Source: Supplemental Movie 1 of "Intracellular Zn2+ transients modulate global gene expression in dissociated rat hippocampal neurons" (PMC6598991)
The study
The authors culture dissociated hippocampal neurons from embryonic day 18 rats, use fluorescent sensors to measure labile Zn2+ inside them at rest and on stimulation, and examine gene expression after stimulation.

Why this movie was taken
It is part of the basic measurement of cytosolic Zn2+ in unstimulated neurons. Cells express the genetically encoded FRET sensor NES-ZapCV2; a higher FRET/CFP ratio means more Zn2+ bound. In a typical calibration, a resting baseline is followed by the Zn2+ chelator TPA (10 µM), then ZnCl2 (10 µM) with the ionophore pyrithione; the addition times for this file are not stated. Four panels: CFP channel (cyan, top left), FRET channel (yellow, top right), composite (bottom left) and FRET/CFP ratio (bottom right, colour scale 0.5 to 4.5, background masked). The printed clock runs from 0 to 1980 s over 34 frames, about 60 s apart. Scale bar length is not given.

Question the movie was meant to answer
How does the sensor ratio in these neurons compare between rest and the calibration treatments, and does it differ between cells or cell regions?

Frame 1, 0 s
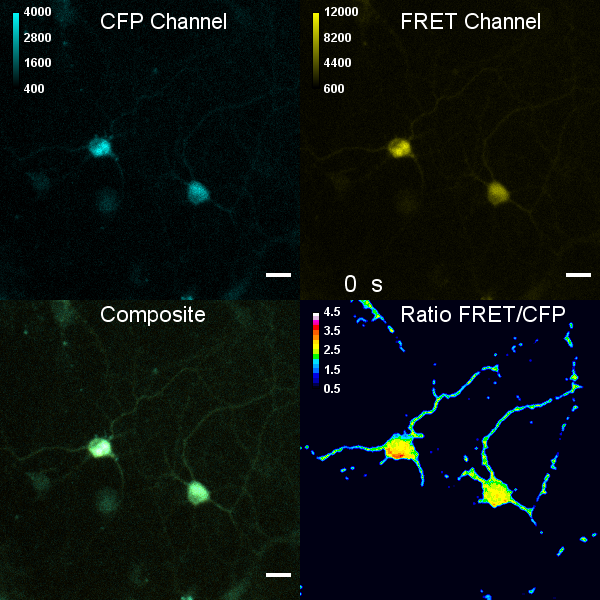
These are two cultured hippocampal neurons, each with a compact soma and branching neurites, expressing NES-ZapCV2 in the cytosol. The sensor joins a CFP donor to a yellow acceptor through zinc-finger domains. When Zn2+ binds, the fingers fold and bring the fluorophores together, so energy transfer and the FRET/CFP ratio rise. Neurons normally keep labile cytosolic Zn2+ very low, in other work around the picomolar to nanomolar range, through metallothionein buffering, ZIP import, and ZnT export and sequestration. TPA should strip Zn2+ from the sensor, and Zn2+ with pyrithione should then load it, giving the limits against which rest is judged.

At 0 s the neurons are presumably at rest, before any addition. Both somata read about 2.5 to 3, so the sensor is probably partly occupied, though this cannot be confirmed until the limits are seen. The left soma reads slightly higher, above 3 along one margin, but its opposite margin reads low, a pairing that suggests slight channel misalignment rather than a Zn2+ microdomain. The neurites read lower, about 1.5 to 2.3. That could mean less bound Zn2+, but their weak signal makes the ratio sensitive to background, so a true soma-to-neurite gradient remains unproven.

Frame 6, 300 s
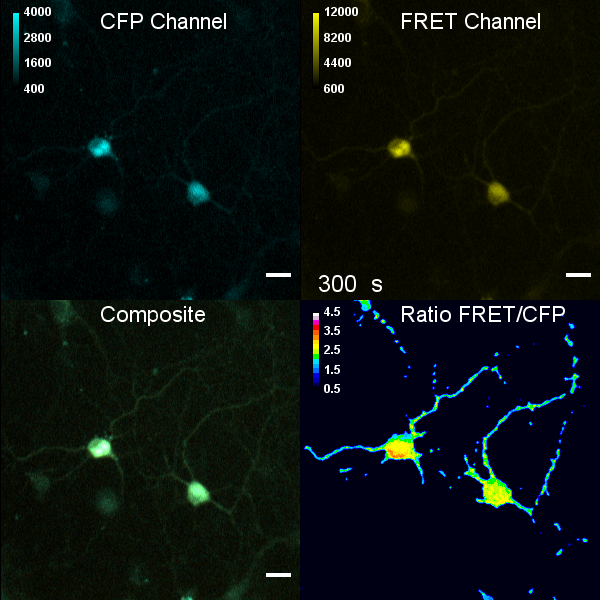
Both neurons hold their cytosolic Zn2+ nearly constant over these five minutes, as expected if they are still at rest with import, export and buffering in balance. The somata stay near 2.4 to 3 and the neurites near 1.5 to 2.3, with no step in either direction, so neither chelator nor Zn2+ load has visibly acted on the sensor. The right soma, and the high margin of the left one, may read slightly lower than at 0 s. This is close to frame-to-frame variation, and slow acceptor bleaching could produce it as easily as a small loss of Zn2+.

The left soma remains slightly higher than the right, so the difference between cells is reproducible, but it could reflect expression or background as well as Zn2+. Its paired high and low margins also persist in place, which fits a fixed channel offset better than a transient Zn2+ signal. Thin neurite segments come and go only as their weak signal crosses the mask threshold.

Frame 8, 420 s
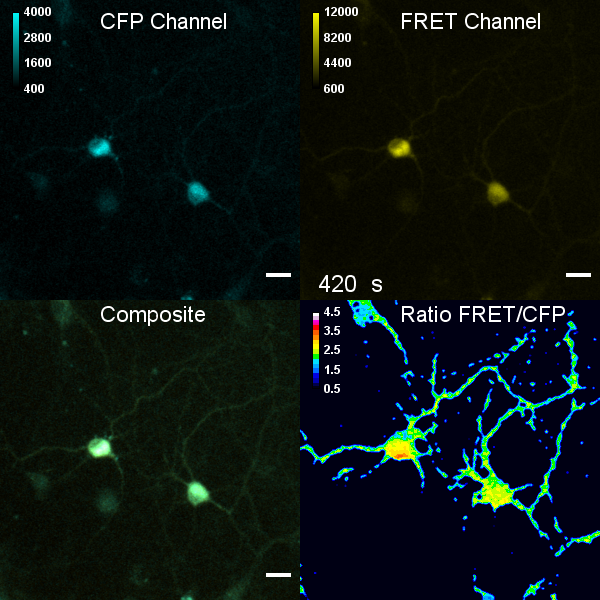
Cytosolic Zn2+ shows no clear step in either neuron. The left soma is unchanged, averaging about 2.7, and the right averages about 2.45, a shallow drift from 2.57 at 0 s that barely exceeds frame-to-frame variation. A strong chelator reaching the cytosol should pull the sensor down in both somata together, and Zn2+ with pyrithione should push it up. Neither is evident yet.

The neurites have not grown. Between 360 and 420 s many more branches, and a faint neighbouring cell, enter the ratio map at once, doubling the area it covers, yet the same processes were already faintly present in the raw channels. Along their midlines the neurites still read about 2.2 to 2.3, as before. The background rises slightly, by 2 to 3%, in both channels in the same frame, so faint processes have probably been lifted over the mask threshold, perhaps by a small focus or illumination shift, though the movie does not identify the cause. The displayed somatic ratio is close to what the raw signals give without background subtraction, and the background itself has a ratio near 2.1. Dim neurites are therefore pulled toward that value, which leaves a true Zn2+ gradient unproven.

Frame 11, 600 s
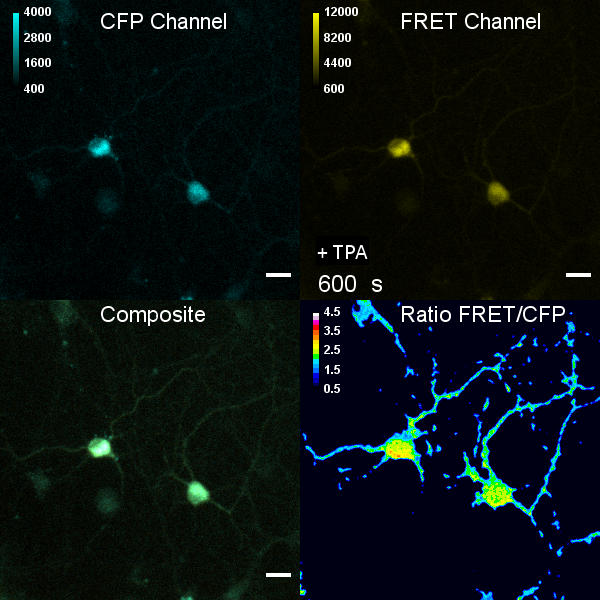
Both somata are now losing Zn2+ from the sensor, because TPA has been added: its label first appears at 600 s, and the ratio drops in that same frame after staying level through 540 s. The left soma falls from a mean near 2.7 to 2.5, the right from about 2.5 to 2.3. TPA is a cell-permeable Zn2+ chelator [PMC8244538], so it probably lowers free cytosolic Zn2+ and draws the metal off the sensor's fingers, separating the fluorophores. FRET emission falls about 5% while CFP rises slightly, the direction expected when energy transfer weakens.

A joint fall within one frame interval is too abrupt for the slow bleaching considered earlier, and it supports partial occupancy at rest. The decline may not be finished, so this is not yet the minimum. The neurites and faint neighbouring cell also read lower, but they cannot be taken as Zn2+ loss yet: the FRET background darkens by about 12% in this frame while the CFP background hardly changes, and that alone would lower the ratio of dim processes. The change in map coverage before 420 s was not the labelled TPA addition. The left soma still reads higher, so that difference may partly be independent of Zn2+.

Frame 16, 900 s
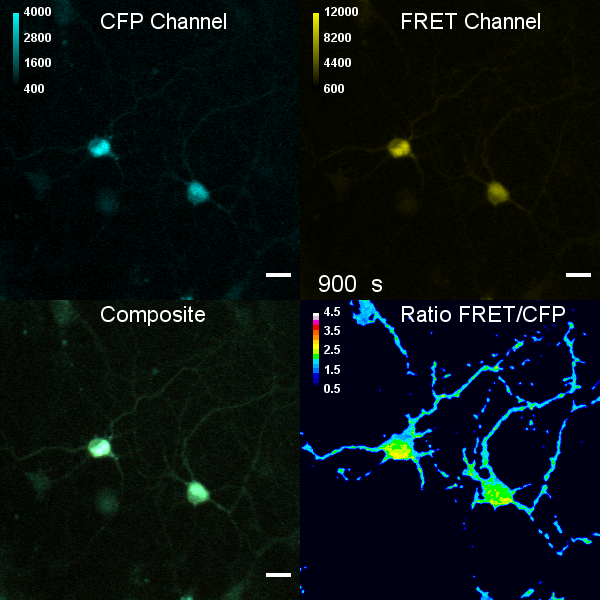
The sensor in both neurons gives up its remaining removable Zn2+ quickly and then rests at a floor. The fall is almost complete one frame later, at 660 s, and finished by about 720 s, after which both somata are flat to 900 s, averaging about 2.3 on the left and 2.2 on the right. CFP brightens about 8% while FRET emission falls about 7% from rest, the reciprocal change expected as energy transfer is lost. Free Zn2+, sensor sites and any exchangeable buffer therefore all seem to have yielded to TPA within about two minutes. The level floor leaves little room for slow acceptor bleaching.

The TPA label disappears after 780 s without any rebound, so chelation probably persists, and the label's end does not establish a washout. The somata now read closer together, so part of the left cell's higher resting ratio may have been Zn2+. The neurites also fell a little further after 600 s, now against a steady background, so they have probably lost Zn2+ too. They still read lower, about 2.0 along their midlines and less at their edges, even after chelation, so much of the soma-to-neurite difference is probably background rather than resting Zn2+. Both cells keep their shape and processes, with no visible injury.

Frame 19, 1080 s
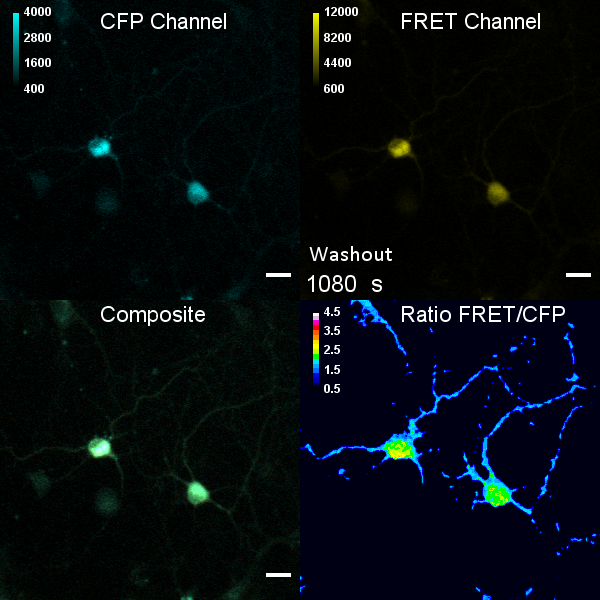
The sensor in both neurons stays at its TPA floor. The somata hold near 2.0 to 2.6 through 1020 s, so this plateau is probably close to the Zn2+-free minimum, with the remaining ratio coming from the empty sensor's own FRET and spectral bleed-through. Washout is first labelled at 1080 s, so TPA probably stayed in the bath until about then. Removing it should keep leftover chelator from capturing the Zn2+ expected next. The somata do not rebound in this first washout frame, as expected if TPA inside the cells clears slowly or the cytosol has little free Zn2+ to rebind.

The neurites and the faint neighbouring cell drop abruptly at 1080 s, from about 1.4 to 2.0 down to roughly 1.2 to 1.7, while the somata barely change. Removing a chelator should not deepen Zn2+ loss, and the raw background darkens in the same frame, so this is more likely a background shift from the solution exchange. It strengthens the doubt about a soma-to-neurite Zn2+ gradient.

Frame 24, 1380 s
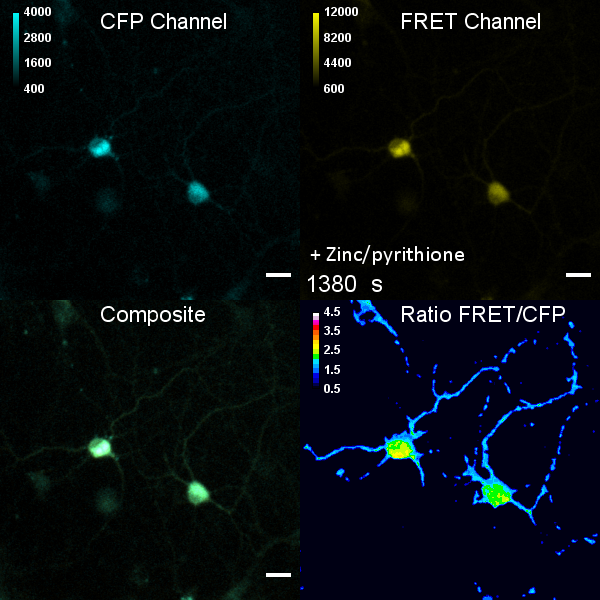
Both neurons keep the sensor near its Zn2+-poor floor throughout the washout. The left soma averages about 2.3 and the right about 2.2 from 1080 to 1320 s, with no clear recovery toward rest. Either TPA lingers inside the cells, or the stripped cytosol cannot refill its buffers and the sensor in five minutes from the little Zn2+ probably available in the bath. A small regain cannot be excluded: the background is darker since 1080 s, and subtracting it raises both somata by about 0.1 above their TPA level. That is roughly a quarter of what they lost, but it appears with the background change and grows little afterwards, so it may be a correction error.

Zn2+ with pyrithione is first labelled at 1380 s, yet neither soma nor neurites rise in that frame, whereas TPA acted in its first labelled frame. The ionophore may not have had time to mix and carry Zn2+ across the membrane, or residual TPA and emptied metallothionein may be taking up the first ions. The neurites hold the lower level they took at 1080 s, as a lasting background change after the solution exchange would predict.

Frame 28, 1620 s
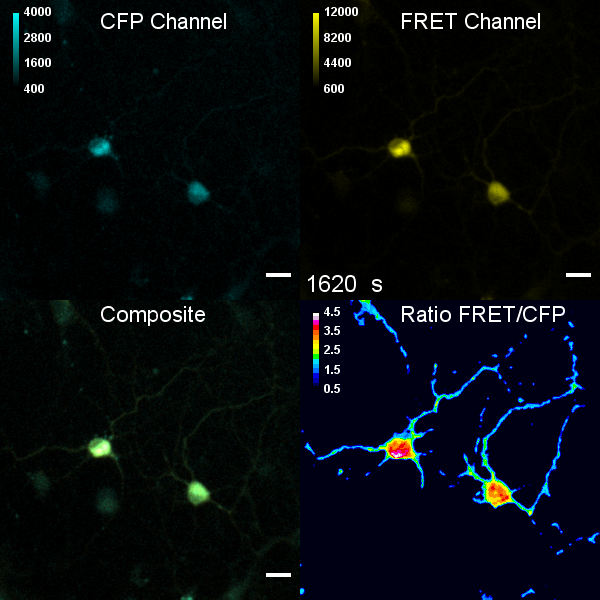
Pyrithione has now carried Zn2+ into both neurons and loaded the sensor. About 80% of the rise occurs between 1380 and 1440 s and the rest by 1500 s, when the somata average about 3.6 on the left and 3.3 on the right. CFP dims by about a quarter while somatic FRET emission brightens by about 16%, as expected when Zn2+ folds the fingers and energy transfer increases. The quiet first labelled frame therefore probably reflected mixing and ionophore delay, and any residual TPA or empty buffer was soon overwhelmed. From the peak the ratio slips to about 3.5 and 3.2 by 1620 s, when the label ends: a small loss of bound Zn2+ or of acceptor signal, not a collapse.

Against these limits, resting somata sat about 30% of the way from floor to peak, or nearer 20 to 25% once background is subtracted, assuming both limits were reached. Because the left also reads higher when loaded, the suggestion that its higher resting ratio was partly Zn2+ is weakened. Neurites rise too, to only about 2.1 along their midlines as displayed. With background subtracted they go from about 2.4 at rest and 2.1 in TPA to roughly 3.5 to 3.9, close to the somata. Their low displayed ratio is therefore mainly background, and their sensor does load.

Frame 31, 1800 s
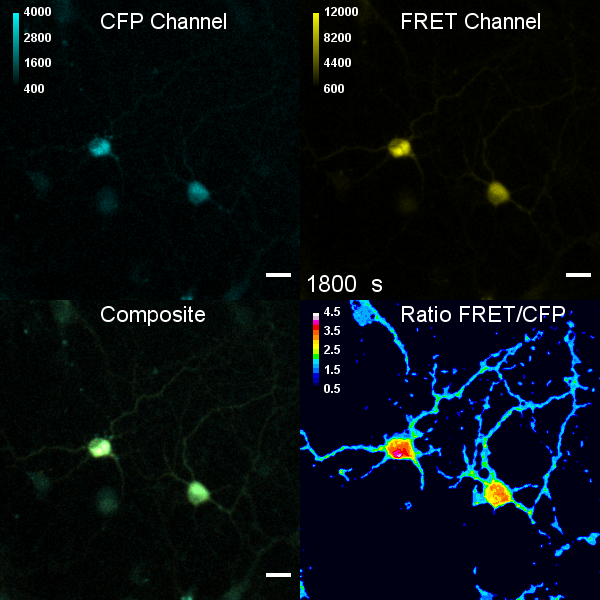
Both neurons keep the sensor heavily loaded with Zn2+ for three minutes after the pyrithione label ends. The somatic ratio is level from 1620 to 1740 s and then steps down together in both cells at 1800 s, from about 3.5 to 3.4 on the left and 3.2 to 3.05 on the right, still far above the TPA floor. In that frame CFP brightens by about 4% while FRET emission hardly changes, so energy transfer has weakened slightly. Zn2+ delivered by the ionophore mostly remains in the cytosol, either because Zn2+ and pyrithione are still present or because export and buffering cannot clear the load. The step could mean that buffering or ZnT export is taking some Zn2+ off the sensor, but acceptor bleaching, falling pH or a disturbance of the bath could also contribute, and a sensor near saturation reports Zn2+ losses poorly.

At 1800 s many fine branches enter the ratio map at once, as at 420 s. They are existing processes, and the background again rises slightly, by about 5%, so a focus, illumination or masking change is likelier than growth. Subtracting that background leaves the somatic step in place. The main processes remain continuous, with no visible injury from the Zn2+ load.

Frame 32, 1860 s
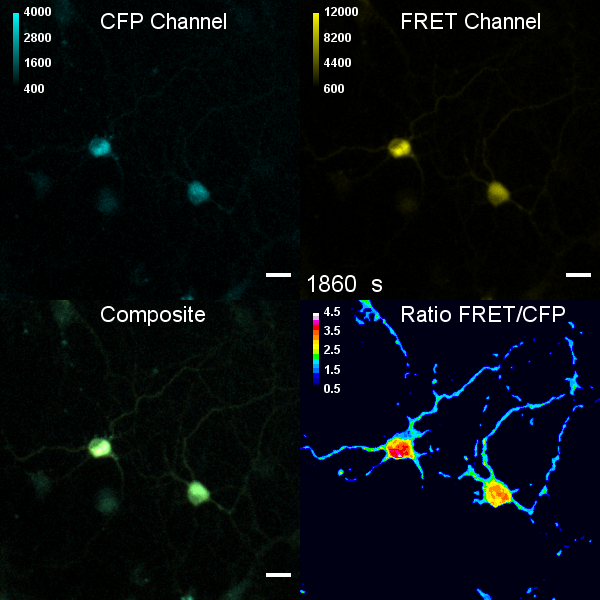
Both neurons still hold most of their Zn2+ load four minutes after the pyrithione label ended. The left soma averages about 3.4 and the right about 3.05, the same as at 1800 s and far above the TPA floor. The background has returned to its earlier level but the somatic ratio has not, and CFP stays a few per cent brighter than at 1740 s. The small drop at 1800 s was therefore a lasting weakening of energy transfer rather than a passing background or focus effect. Partial Zn2+ clearance by ZnT export or metallothionein fits, but so does loss of acceptor signal. Most of the load remains, so Zn2+ and ionophore may still be in the bath, or the load may exceed what transporters and metallothionein can remove.

Many fine branches and most of the faint neighbouring cell leave the ratio map at once, but the main processes remain continuous in the raw channels. The neurons have therefore not retracted or fragmented; weak signal has again fallen below the mask threshold. The surviving neurites read about 2.0 along their midlines, below the somata as displayed, as they should where background makes up most of the signal.

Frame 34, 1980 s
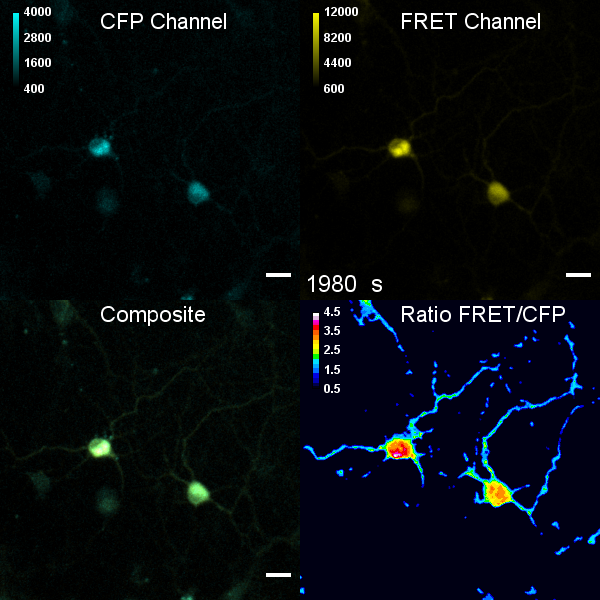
Both neurons stay loaded with Zn2+ to the end of the movie, six minutes after the pyrithione label ended, though not quite at their peak. The left soma ends near 3.4 and the right near 3.0, against peaks of about 3.6 and 3.3, a loss of roughly a fifth to a quarter of the floor-to-peak span. It came mainly as two small steps, by 1620 s and at 1800 s, and the level since has been almost steady. Export or buffering may have removed some Zn2+, but acceptor bleaching or a pH change would look similar here. Continued entry through the ionophore, or a load too large for ZnT export and metallothionein, would explain why most of it stays.

Resting ratios thus lie between the TPA floor and the loaded ceiling, supporting partial, reversible occupancy at rest, though converting that to a concentration needs the sensor's affinity and true limits. The left soma's high margin persists in place under uniform loading, again favouring a channel offset over a Zn2+ microdomain. Neurites read about 2.0 as displayed, but roughly 3.1 to 3.6 once background is subtracted, close to the somata. The movie therefore gives no sound evidence for a resting Zn2+ gradient. The main processes remain continuous, without visible injury.

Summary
Two rat hippocampal neurons hold labile cytosolic Zn2+ low, presumably through import, export and buffering. NES-ZapCV2 reports it because Zn2+ binding folds its fingers and raises FRET. From 0 to 540 s the left soma is level near 2.7 and the right drifts only from about 2.6 to 2.5. TPA, labelled from 600 s, lowers the ratio in its first frame and takes both somata to a floor of about 2.3 and 2.2 by 660 to 720 s, as Zn2+ is probably withdrawn from the sensor. During washout, from 1080 s, the somata show no clear recovery. Zn2+ with pyrithione is labelled at 1380 s. The ratio rises steeply by 1440 s and peaks at 1500 s near 3.6 and 3.3, as CFP dims and FRET emission brightens. It then slips in two small steps, losing a fifth to a quarter of the floor-to-peak span, but both neurons stay loaded at 1980 s, without visible injury to their main processes.

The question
The movie answers this partly. For treatments it is clear: somatic resting ratios (0 to 540 s) lie above the TPA floor (720 to 1320 s) and below the Zn2+/pyrithione peak (1500 s). The sensor is therefore partly occupied at rest, about 30% of the displayed span, or 20 to 25% with background subtracted, assuming both limits were reached. The peak is about 50% above rest after background subtraction, matching the 49% reported for ZapCV2, but the floor-to-peak ratio of 1.8 is below the reported 2.2 [PMC6805855], so the limits may be incomplete. The left soma reads higher, but also when loaded, so its normalised occupancy may not differ from the right. Neurites read well below somata as displayed because background dominates their signal. With it subtracted they read about 2.4 at rest, 2.1 in TPA and 3.5 to 3.9 loaded, close to the somata, so no regional Zn2+ difference is supported. Two cells cannot establish variation across the culture.

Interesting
1. The somata do not clearly regain Zn2+ during five minutes of washout. TPA may linger inside, or the bath may supply too little Zn2+ to refill buffers. Background subtraction leaves room for a regain of about 0.1. Washing into medium with controlled Zn2+, with and without ZIP knockdown, would test this.

2. Most of the load persists after the pyrithione label ends, with a small drop by 1620 s and another at 1800 s, both shared by the two cells. I am confident in the persistence and the steps but not the mechanism: entry may continue against limited export, and acceptor bleaching or pH could produce part of the loss. A lower-affinity sensor, a verified washout and ZnT1 manipulation could separate these; TPA at the end would show that the signal is still reversible.

3. Apparent differences in sensor range are mostly background. The neurites' narrow displayed range widens to nearly that of the somata once background is subtracted, and the two somata then span almost the same range. I am fairly confident of this, though neurite values are noisy. Background-corrected calibration in many cells, beside a Zn2+-insensitive sensor and a pH reporter, would test it.

